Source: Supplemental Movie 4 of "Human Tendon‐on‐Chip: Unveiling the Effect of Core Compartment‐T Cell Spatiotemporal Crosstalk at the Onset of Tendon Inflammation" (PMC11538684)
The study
The authors build a human microfluidic chip with a central tendon core (patellar tendon cells and aligned magnetic microfibers in platelet lysate hydrogel) beside a channel lined with EA.hy926 endothelial cells. They introduce Jurkat T cells through this channel and film them by epifluorescence.

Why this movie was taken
It appears to belong to the T cell tracking set. Green is the T cells (tGFP Jurkat line; a figure legend says green cell tracker). Coloured lines appear to be cell tracks, already drawn in full in the first frame; circles appear to mark detected cells. Single panel; no clock, scale bar or compartment label. Which condition is shown is unsure: non-activated T cells, CD3/CD28-activated T cells, or activated T cells with an IL-1β-treated core. The methods give one image per 15 min for 24 h, but the file has 173 frames, so its interval is uncertain.

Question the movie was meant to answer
How do individual T cells move over time in the chip, in what direction and how far?

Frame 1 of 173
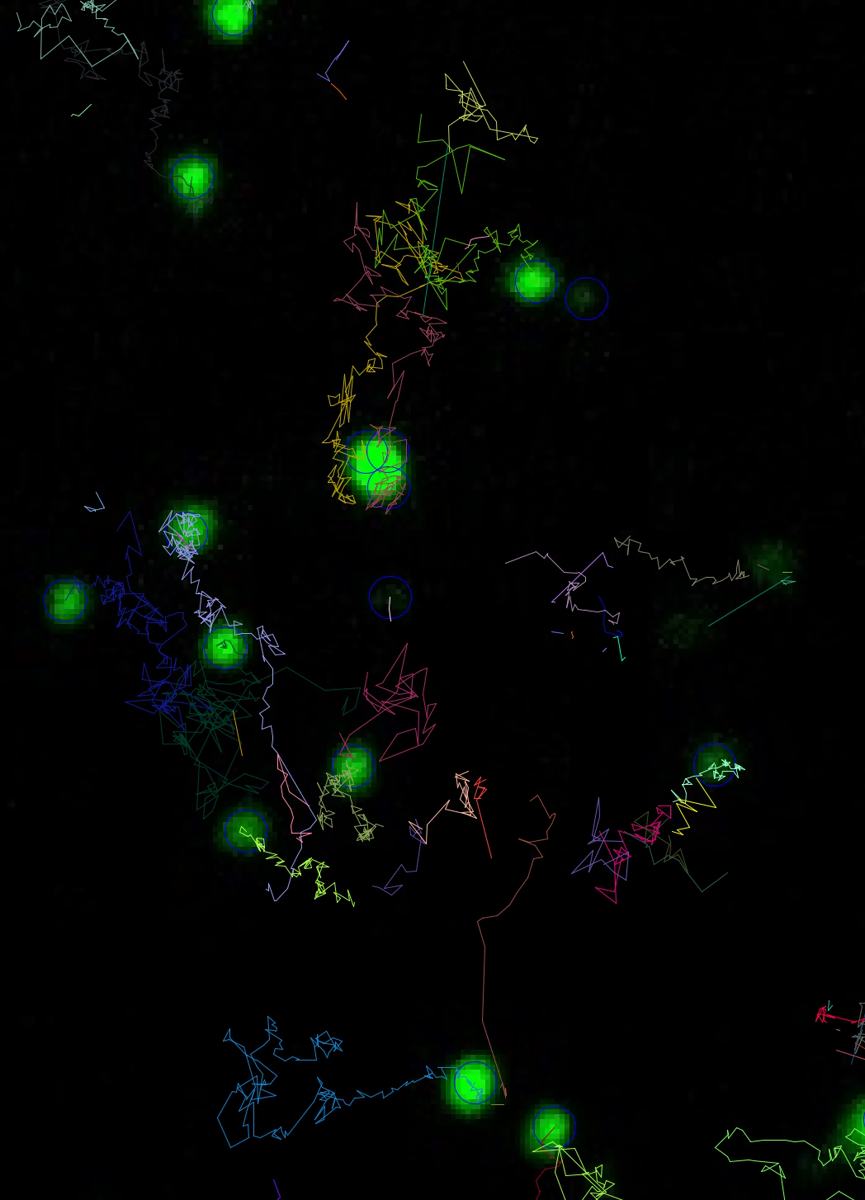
The system is a miniature human tendon with its vascular border: patellar tendon cells in a hydrogel core, an EA.hy926 endothelial lining beside it, and Jurkat T cells introduced along the endothelial channel. In tissue, T cells generally arrest on endothelium through integrins such as LFA-1, crawl by actin-driven protrusion and rear contraction, then cross toward chemokines from inflamed stroma. The experiment asks whether these T cells merely wander or make net progress in a particular direction. Only the T cells are labelled, so the endothelium and core cannot be located, and no direction can yet be called "toward the tendon".

At the start, the T cells are sparse and mostly solitary, appearing as compact, rounded bodies without resolvable protrusions at this coarse sampling. One larger, brighter body carries three overlapping detections, so it is probably a small cluster of touching cells; Jurkat cells readily clump. A few faint cells probably lie at other depths, or hold less label.

The tracks, already drawn in full, are a forecast rather than motion seen so far. Many are tight, reversing tangles joined by straighter stretches, suggesting local searching with occasional relocation. Isolated long, straight jumps could instead be drifting cells or linking errors.

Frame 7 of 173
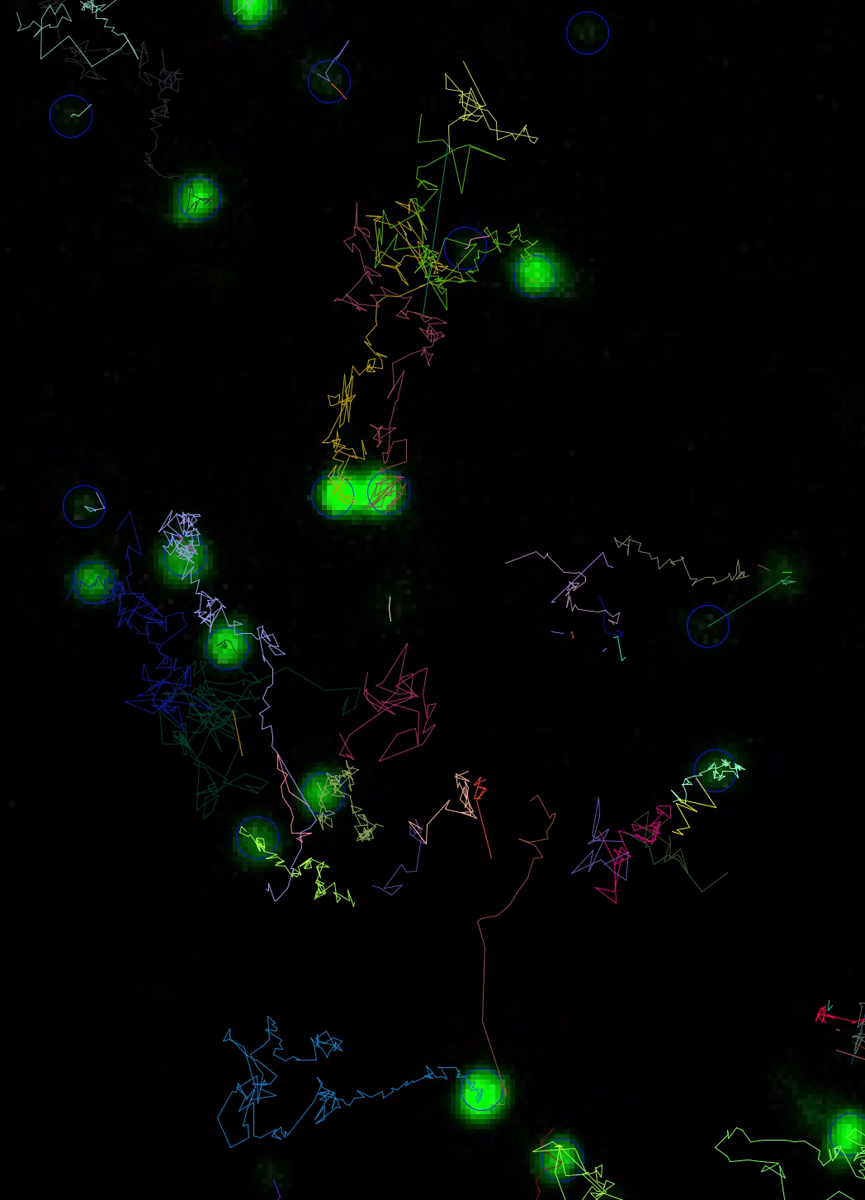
The T cells are mostly jittering in place, and the most telling event is in the bright body: what looked like a cluster resolves into two equal, rounded cells joined side by side. It first lengthens into two lobes, then the pair's axis tilts back and forth before ending roughly perpendicular to its early orientation. Two cells may simply have been stacked or tightly stuck and swivelled into view. A late division is also possible, since the body began larger and brighter than its neighbours, but no chromatin label can settle it. The earlier three detections were probably an overcount.

Elsewhere, cells shift by about a body width or less. Most have some bottomward component, so slight shared settling cannot be excluded, but the distances are very unequal and a few cells go the other way or hardly move. That mainly fits weakly polarised, non-directional motility. The upper-left cell briefly has a dim extension that separates into its own detection, then fades; this is probably a second cell at another depth rather than a trailing tail. Such dim cells drop in and out of detection, which probably explains many short track fragments.

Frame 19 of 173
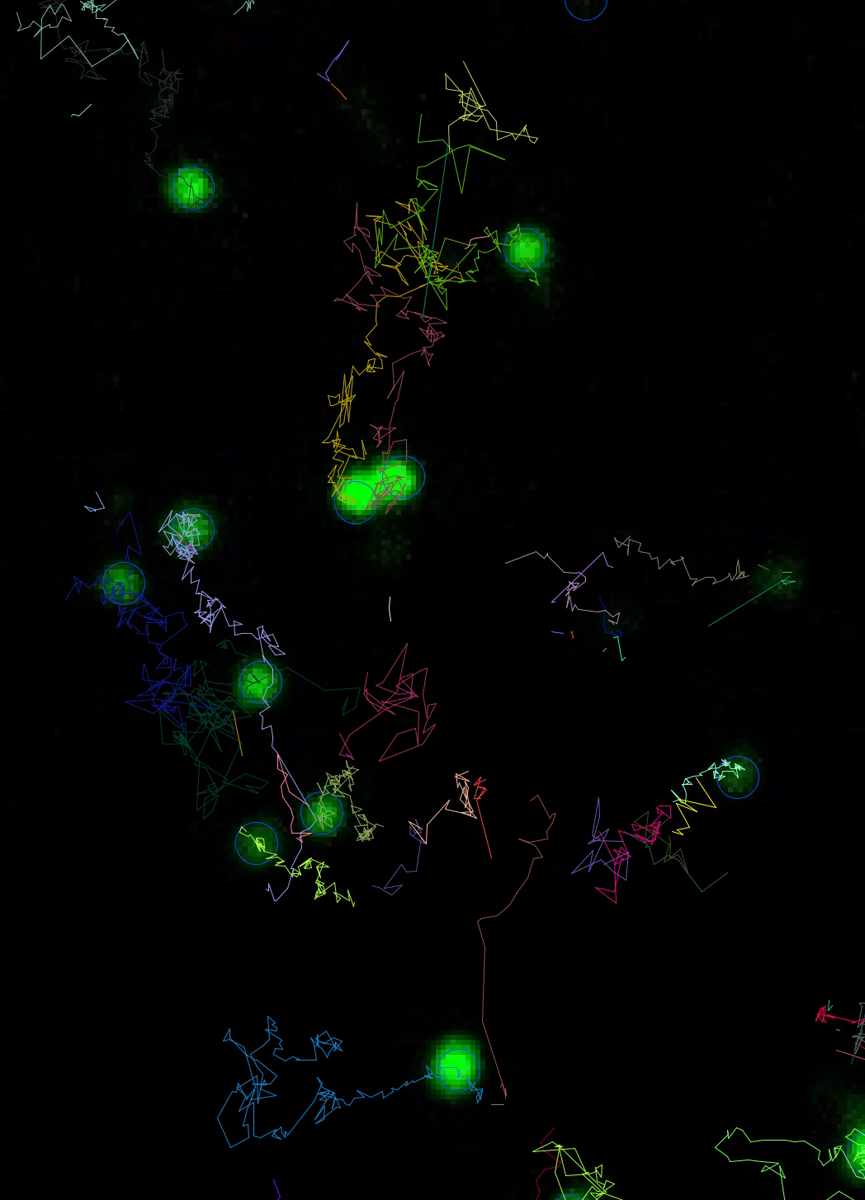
The T cells are still wandering without a shared heading, but some wobble now adds up to real displacement. The middle cell of the left-hand group moves about one body width, away from its upper neighbour. Most of this comes in one early burst, and then it nearly stalls. The bright cell near the bottom shifts somewhat less, in nearly the opposite direction, toward the long path drawn for it. Cells at three different edges drift partly or wholly out of view. Such divergence again argues against flow or stage drift. The stop-and-go pattern could be brief actin-driven polarity that soon collapses, although passive jostling of loosely attached, rounded cells is not excluded.

The doublet stays joined while its axis tilts one way, swings back and tilts the other, its centre wandering too. This reversal fits two cells tugging unevenly on each other better than steady spinning or alignment with flow. Homotypic adhesion, perhaps LFA-1–ICAM, or a persisting link between daughter cells could hold them; the label cannot distinguish these.

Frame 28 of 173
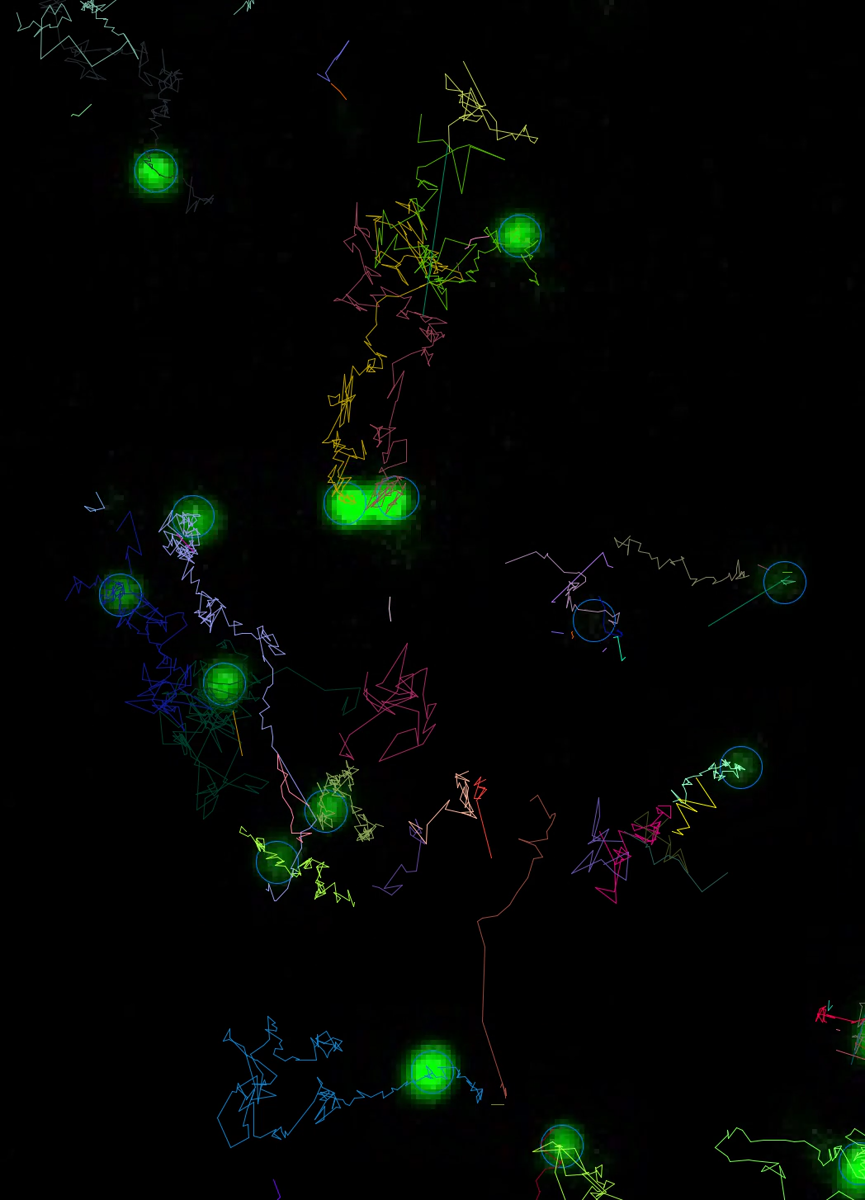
A few T cells now hold a heading for several frames instead of collapsing back into jitter, which favours short-lived actin polarity over passive jostling. The upper-left cell and the middle cell of the left-hand group each cover most of a body width in small steps with little backtracking. The middle cell has turned from its earlier course, so its near-stall was a pause before reorienting. The bright lower cell turns too, from a diagonal course to a sideways one along its long drawn path.

These three travel broadly the same way, but a lower neighbour moves almost oppositely, another cell enters from the bottom edge by about a body width, and several barely move. Uniform flow or stage drift therefore remains unlikely. The shared heading could be chance or a weak cue; with the tendon core unlabelled, it cannot be called chemotaxis.

Meanwhile many of the faint, blurred signals seen since the start are fading out, while the bright cells remain. Loosely held cells may be leaving the focal layer, settling or being lost; debris clearing or label fading is also possible.

The doublet stays attached, its axis rotating slowly while its centre shifts slightly. Its adhesion therefore outlasts the cells' relative movements, whether they are siblings or simply stuck together.

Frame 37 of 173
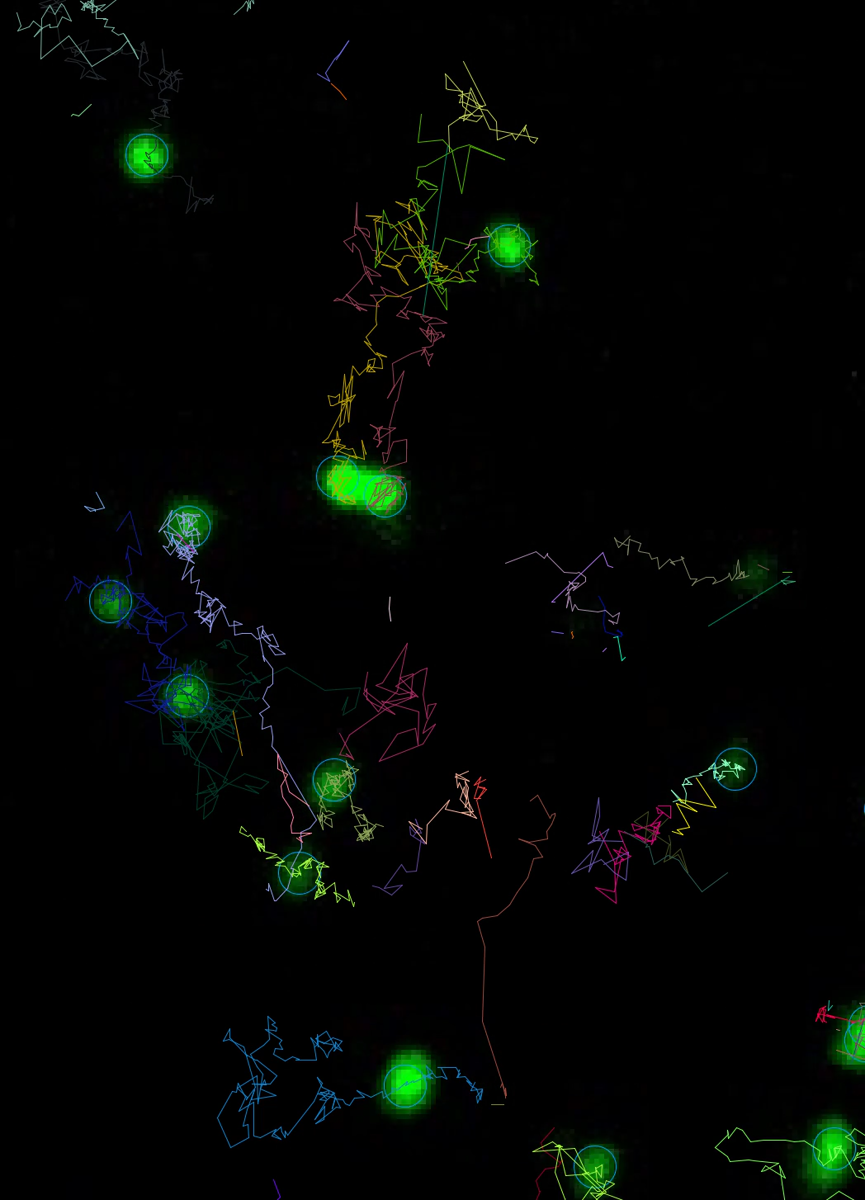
The T cells keep moving as individuals, and polarity now looks more durable in some than in others. The middle cell of the left-hand group advances nearly a body width in small steps with little backtracking. The bright lower cell stays on roughly the same heading, but covers much of its distance late. By contrast, the cell at the bottom edge hardly moves, jumps most of a body width in a brief burst back toward that edge, then stalls. Sustained actin-driven crawling probably explains the first pattern; a slip or transient detachment could equally explain the jump.

The shared heading noted earlier is weakening: the upper-left cell now moves at a large angle to the other two, and the two lower cells of the left-hand group separate. That favours independent wandering over a strong common cue.

The doublet rocks but shifts as a unit by about a third of a cell width, so its adhesion now carries both cells along. The faint cell at right loses and regains detection while its haze persists, supporting fragmented tracking rather than departure.

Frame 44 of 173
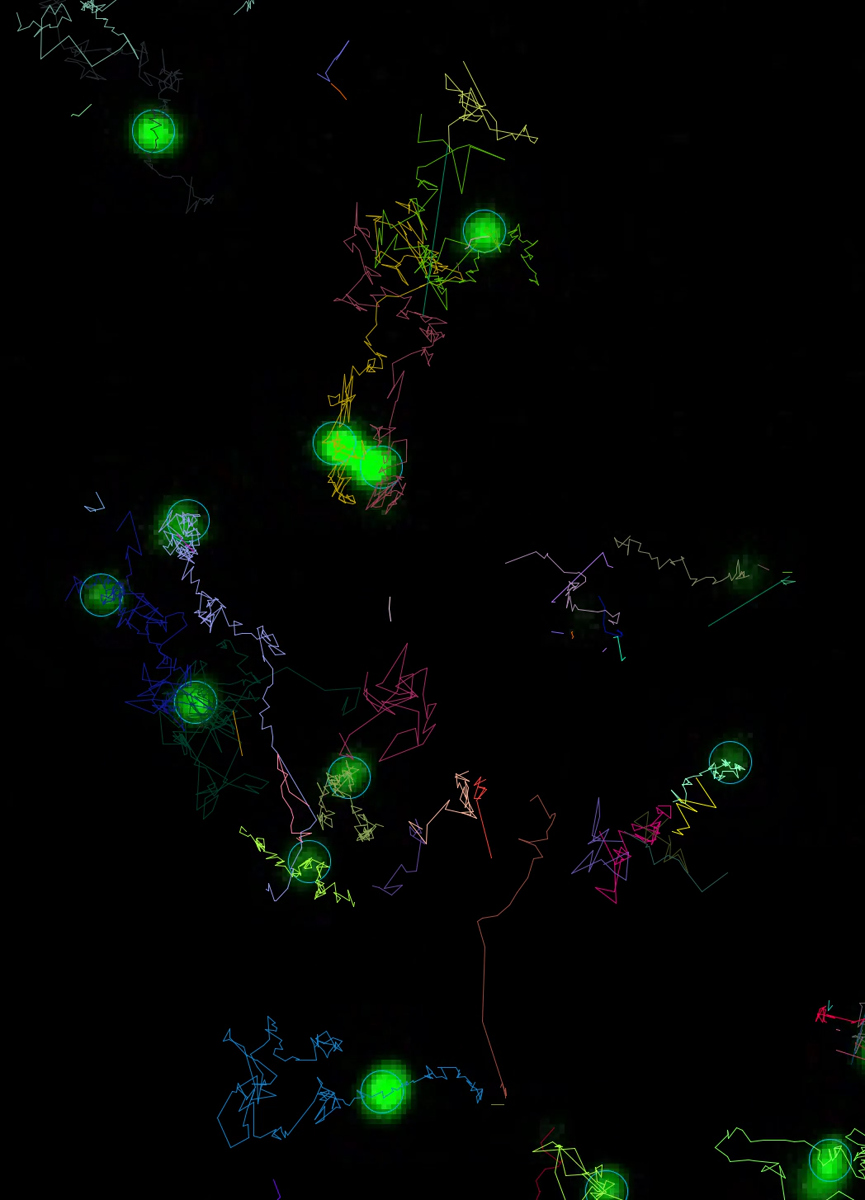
The joined pair of T cells now relocates as a unit. After barely moving at first, its centre advances by roughly two-thirds of a cell width, while the spacing between the cells stays nearly constant and the axis tilts only modestly. The pair travels largely broadside, with neither cell clearly leading, so simple towing in line fits poorly. Both cells probably gain traction in a similar direction, although passive displacement of the bound pair remains possible.

Single cells show different rhythms. The upper-left cell makes fairly steady progress along its recent heading, whereas the cell to the right of the pair moves, backtracks, then jumps and nearly stalls. The bright lower cell moves sideways toward its long drawn path before slowing. Most cells in the left-hand group shift by less than half a body width.

The upper-left cell and the pair share a heading, but the bottom-edge cell moves oppositely and partly leaves view. This again argues against uniform drift and supports intermittent, individually timed motility, with no demonstrated tendon-directed cue.

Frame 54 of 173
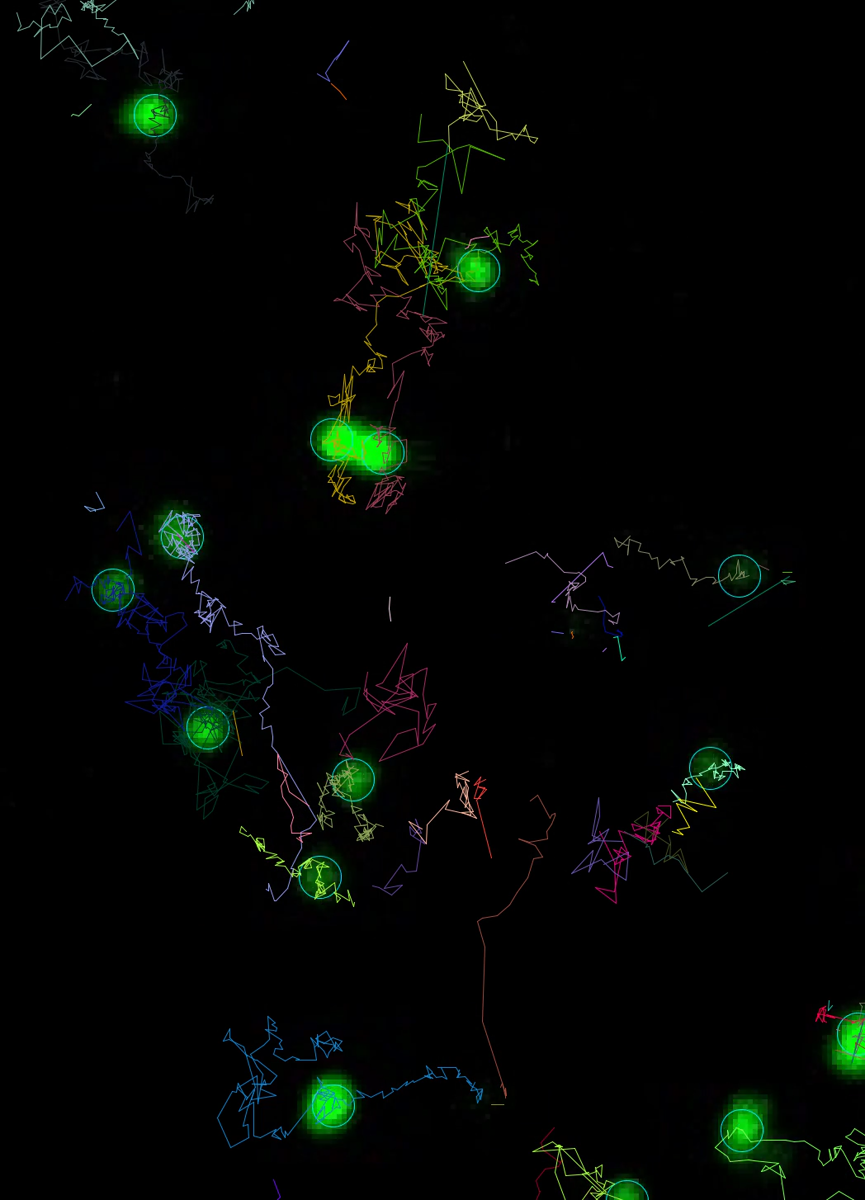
The T cells now show their clearest persistent run: the cell near the lower right corner covers about two body widths away from the edge, moving little at first and then in longer same-way steps. The bright lower cell also advances more than a body width, with an early burst followed by small steps along its existing heading. In known T cell crawling, stable front-rear actin polarity gives such persistence, so that is probable here, although the label shows neither actin nor attachment.

The cell above and right of the doublet resumes after its stall and moves about a body width in small steps on a different course. The upper-left cell slows and slightly backtracks. The bottom-edge signal appears to move inward, dim, then return outward, but its identity is uncertain.

The doublet's relocation stops: its axis swings past level and back while its centre barely shifts, so adhesion persists without coordinated traction. The two longest runs share a rough heading, but neighbours do not follow, so a common cue remains unproven.

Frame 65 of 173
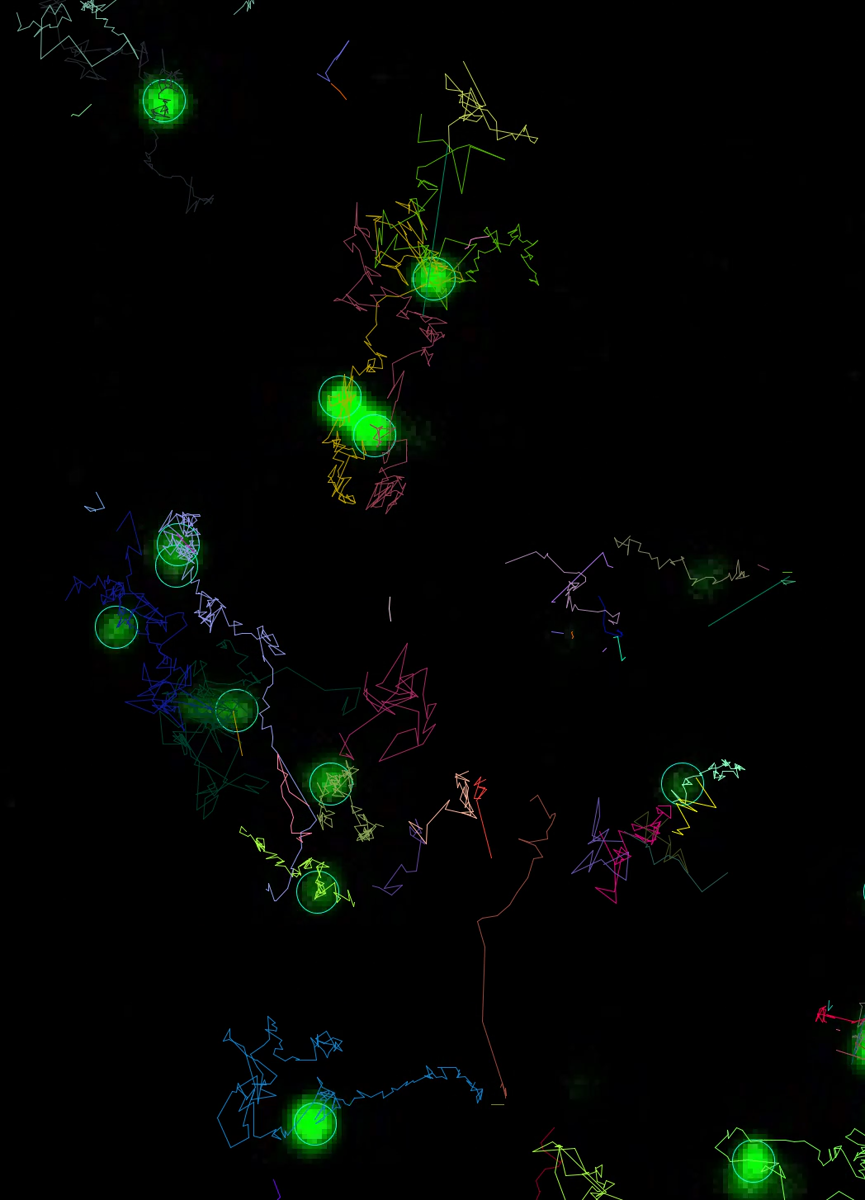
The joined T cells show how unevenly they move: their axis first wobbles across level, then one partner swings sharply around the other, which stays nearly in place. Cell spacing hardly changes and the steeper tilt then persists, moving the pair's centre by about two-thirds of a cell width. The junction therefore acts as a durable pivot, and probably only the swinging cell gained traction, although a tug on a loosely anchored partner would look similar.

The earlier persistent run has ended. The cell near the lower right corner turns and drifts most of a body width back toward the bottom edge, and the bright lower cell moves one way, then reverses. The cell above the pair idles before a late jump. Polarity thus appears to last several frames, then collapse or reorient, with no sign of a lasting directional cue.

The left-hand group's middle cell now has a dim neighbouring signal; an overlapping cell at another depth is likelier than a protrusion, so its late jump may be a detection switch.

